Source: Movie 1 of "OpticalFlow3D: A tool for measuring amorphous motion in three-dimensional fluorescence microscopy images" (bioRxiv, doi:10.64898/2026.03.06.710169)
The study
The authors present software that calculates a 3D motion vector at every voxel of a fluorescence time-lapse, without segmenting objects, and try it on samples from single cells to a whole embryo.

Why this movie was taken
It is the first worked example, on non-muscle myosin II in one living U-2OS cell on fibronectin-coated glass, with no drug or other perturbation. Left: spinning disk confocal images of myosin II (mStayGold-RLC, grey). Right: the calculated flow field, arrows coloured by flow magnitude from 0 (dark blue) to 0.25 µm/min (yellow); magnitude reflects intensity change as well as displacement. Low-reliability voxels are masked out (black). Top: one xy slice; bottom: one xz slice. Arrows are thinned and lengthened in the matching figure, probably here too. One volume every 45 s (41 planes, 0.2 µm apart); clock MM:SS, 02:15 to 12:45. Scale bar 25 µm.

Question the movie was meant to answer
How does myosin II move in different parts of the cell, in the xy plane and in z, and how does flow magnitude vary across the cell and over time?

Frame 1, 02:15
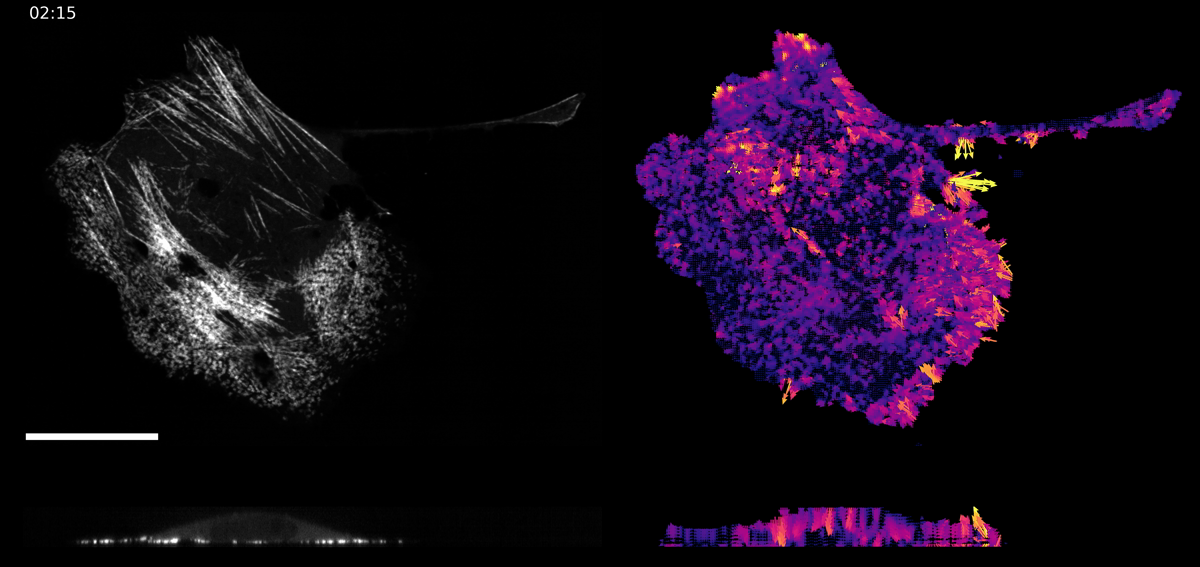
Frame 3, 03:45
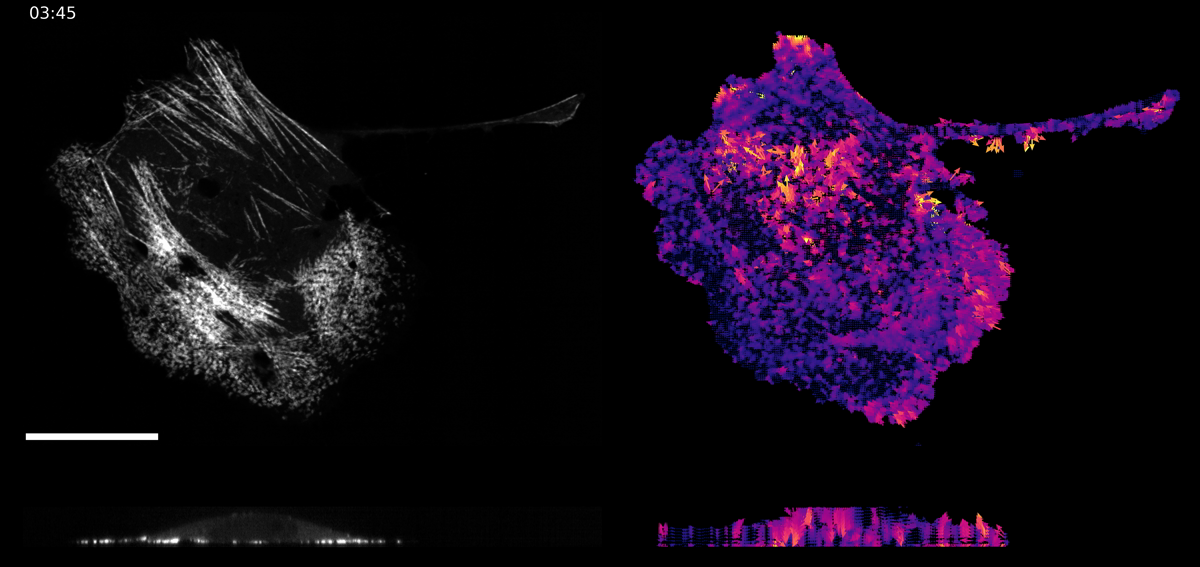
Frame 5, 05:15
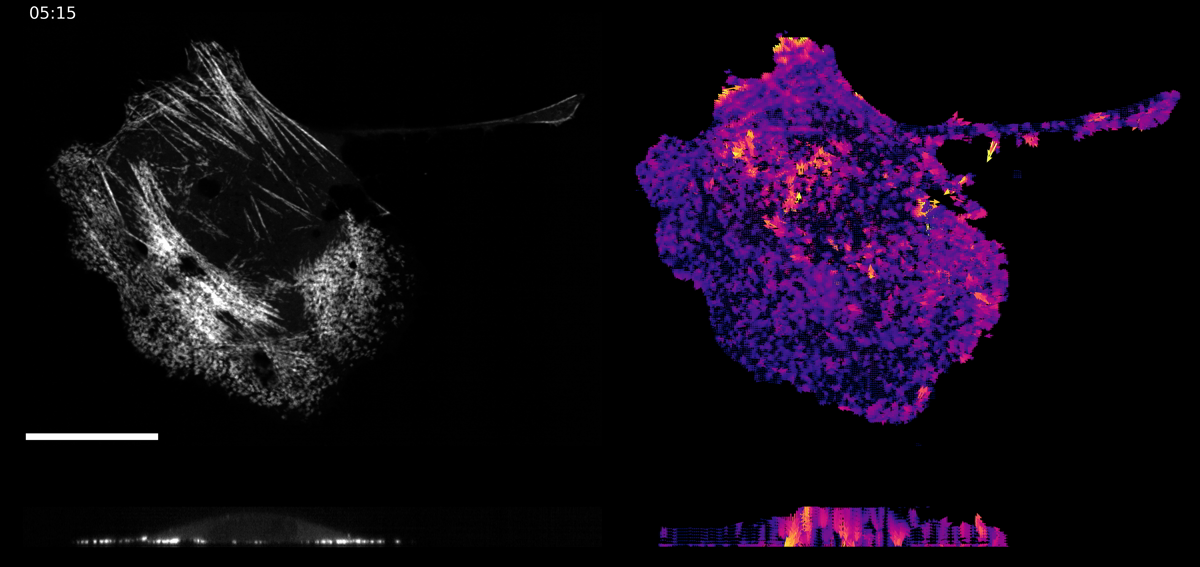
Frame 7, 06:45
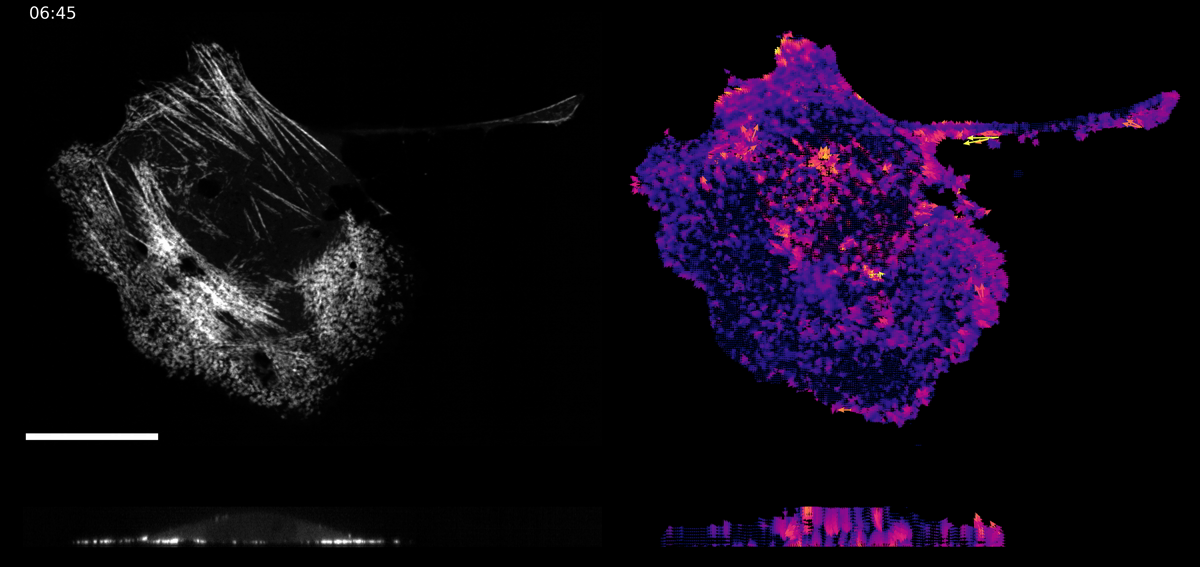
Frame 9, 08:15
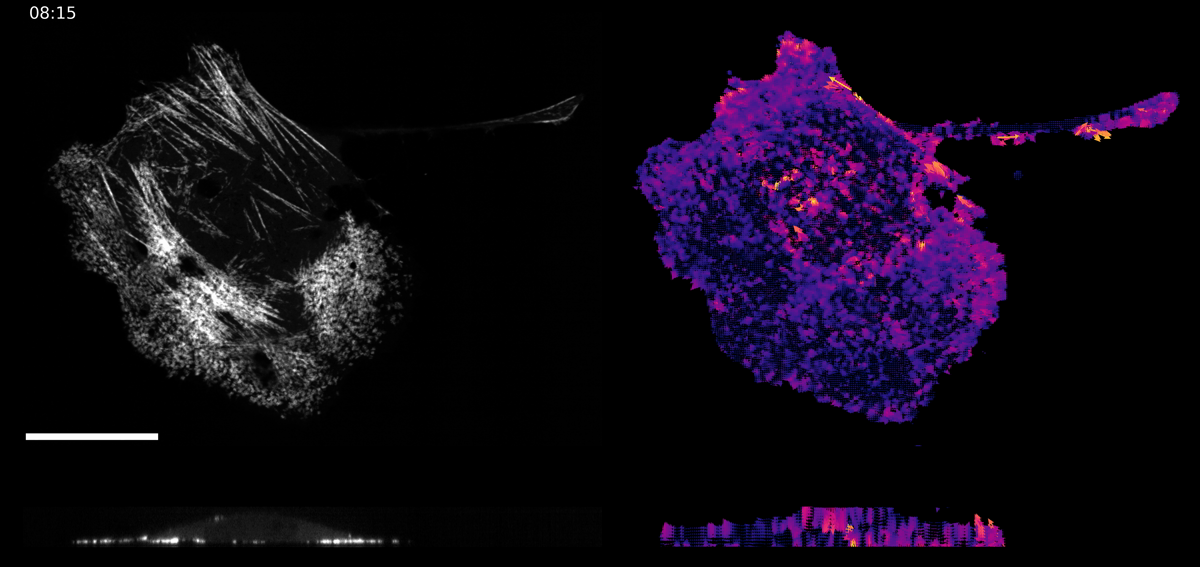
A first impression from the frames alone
Myosin retreats from the fibre ends while the shafts stay in place. By the notes' measurements, myosin at the outer corners draws in 1.7-1.9 µm over the movie while shafts and thick bundles shift about 0.2 µm. A uniformly contracting fibre would spread its shortening along its length. The end segment may be gaining myosin-free actin at the adhesion, the terminal sarcomere-like units may be shortening against a stiff shaft, or the corner may be retracting. Actin assembly at adhesions at similar rates is known from other U2OS cells; which process acts here is inference.

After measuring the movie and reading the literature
Fibre ends move in with receding cell edge
In one unperturbed cell, myosin at the outer ends of stress fibres moved inward by up to 2 µm in ten minutes, usually together with the cell edge, and this movement faded with distance until it was nearly gone about 10 µm further in.

What is missing comes first. Movie 1 has no adhesion, actin or membrane marker, so it cannot show whether adhesions slide. Spacing between individual myosin spots could not be followed, and z-motion is available at one time point only.

What is seen: in this one U-2OS cell, myosin at the outer ends of the parallel stress fibres moves inward on 6 of 6 lines, by 0.6-1.9 µm in 10.5 minutes; three lines reach the 1.7-1.9 µm first reported. Controls with known shifts were recovered to about 0.1 px. The apparent 0.2 µm shaft motion is mostly stage drift.

The motion is graded. It falls below 0.25 µm at 9-11 µm from the edge on all six lines. An exponential describes four lines clearly better than a step or straight line; one ties with a step and one is nearly linear. This corrects my first report, where three lines had been started well inside the cell. Two findings do not favour simple compression: outer myosin intensity does not rise consistently, and a pooled profile shows a plateau then a drop.

Does the edge come along? On four lines (A, B, E, F) the dim edge recedes by a similar distance at two thresholds or more; on C roughly; on D this is not established. Slivers remain outside the left corner. Local corner retraction is therefore my preferred reading, at about 65%. Growth of a myosin-free segment stays possible, particularly for D.

Other movies limit the claim. In Movie 4 one of three fibres shows a similar decay, but its end moves 3.15 µm while the actin edge on that line moves about 0.7-1.4 µm, so the gap widens; two fibres translate almost whole. In Movie 2 none of three fibres shows a steady decay. Neither movie was drift-corrected.

The paper already marks these corners as inward-flowing in Fig. 2B and shows them again in Figs 1, S7 and S8, and links rear flow to retraction. It does not, in what I opened, plot displacement along a fibre. The nearest opened study, PMC5477492, has uneven axial myosin flow after local RhoA activation. What is left as new is a modest descriptive profile from one cell. Co-imaging paxillin and actin would decide between sliding and growth.

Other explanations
1) Myosin-free actin growth at a fixed adhesion, about 15%, raised from 7%. For: line D; widening gap in Movie 4; speeds up to about 0.2 µm/min are close to the 0.25 µm/min of dorsal fibres. Against: edge recedes with the ends on A, B, E, F, and the inner fibre does not translate in Movie 1. Ventral contractile fibres grow 0.02 µm/min, but fibre type here is unverified.
2) Only the terminal unit shortens, about 5%. Against: broad decay on 6 of 6 lines; a step fits clearly worse on 4 of 6 and ties on C.
3) Uniform shortening, under 5%: inner part is still; line fits worse than exponential on 6 of 6, only slightly on D.
4) Tilt or focus, about 5%. Phi maps near the corners are pale, slightly downward, at one time point; later z is not shown.
5) Remainder: a mixture, including retrograde flow of the cortical network crossing the lines.

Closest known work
Nearest opened: PMC5477492 (passages). Tracks myosin and alpha-actinin along stress fibres by kymograph with a viscoelastic-friction model. Same: axial flow and strain that is uneven along fibres. Differs: local RhoA activation; the non-activated part moved much like a rigid rod. Left as new: an unprompted, graded inward displacement at receding ends, six lines in one cell.
PMC4714978 (passages): U2OS growth rates at adhesions, ends fixed. Differs: no receding corner profile.
PMC11347286 (passages): review; severed fibres retract along their length.
PMC3312244 (passages): review; stress-fibre contraction retracts the tail.
Peterson 2004 (shortening of peripheral units) and Endlich 2007 (fibre movement from adhesions) are recalled leads, not retrieved, and may be closer.

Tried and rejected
Whole-pixel chained matching: large control scatter. Bright-threshold start for A, C, E: began inside the cell, replaced. Flow-mask edge: depends on panel offset. Puncta-pair spacing, the check the first reader asked for: peaks merged or appeared, so not obtained. Outer intensity gain expected from compression: not found (outer/inner change A 1.14/1.30, B 1.32/1.28, F 0.90/1.06). Pooled distance-to-edge: flat 0.45-0.47 µm to 5 µm, then 0.12 and 0.05, a plateau and drop rather than an exponential; it mixes moving and quiet edges. My first-report claim of a 3.0 µm Movie 4 edge move used 15 min in a different band and was not monotonic; over 10 min that band gives 1.8 µm.

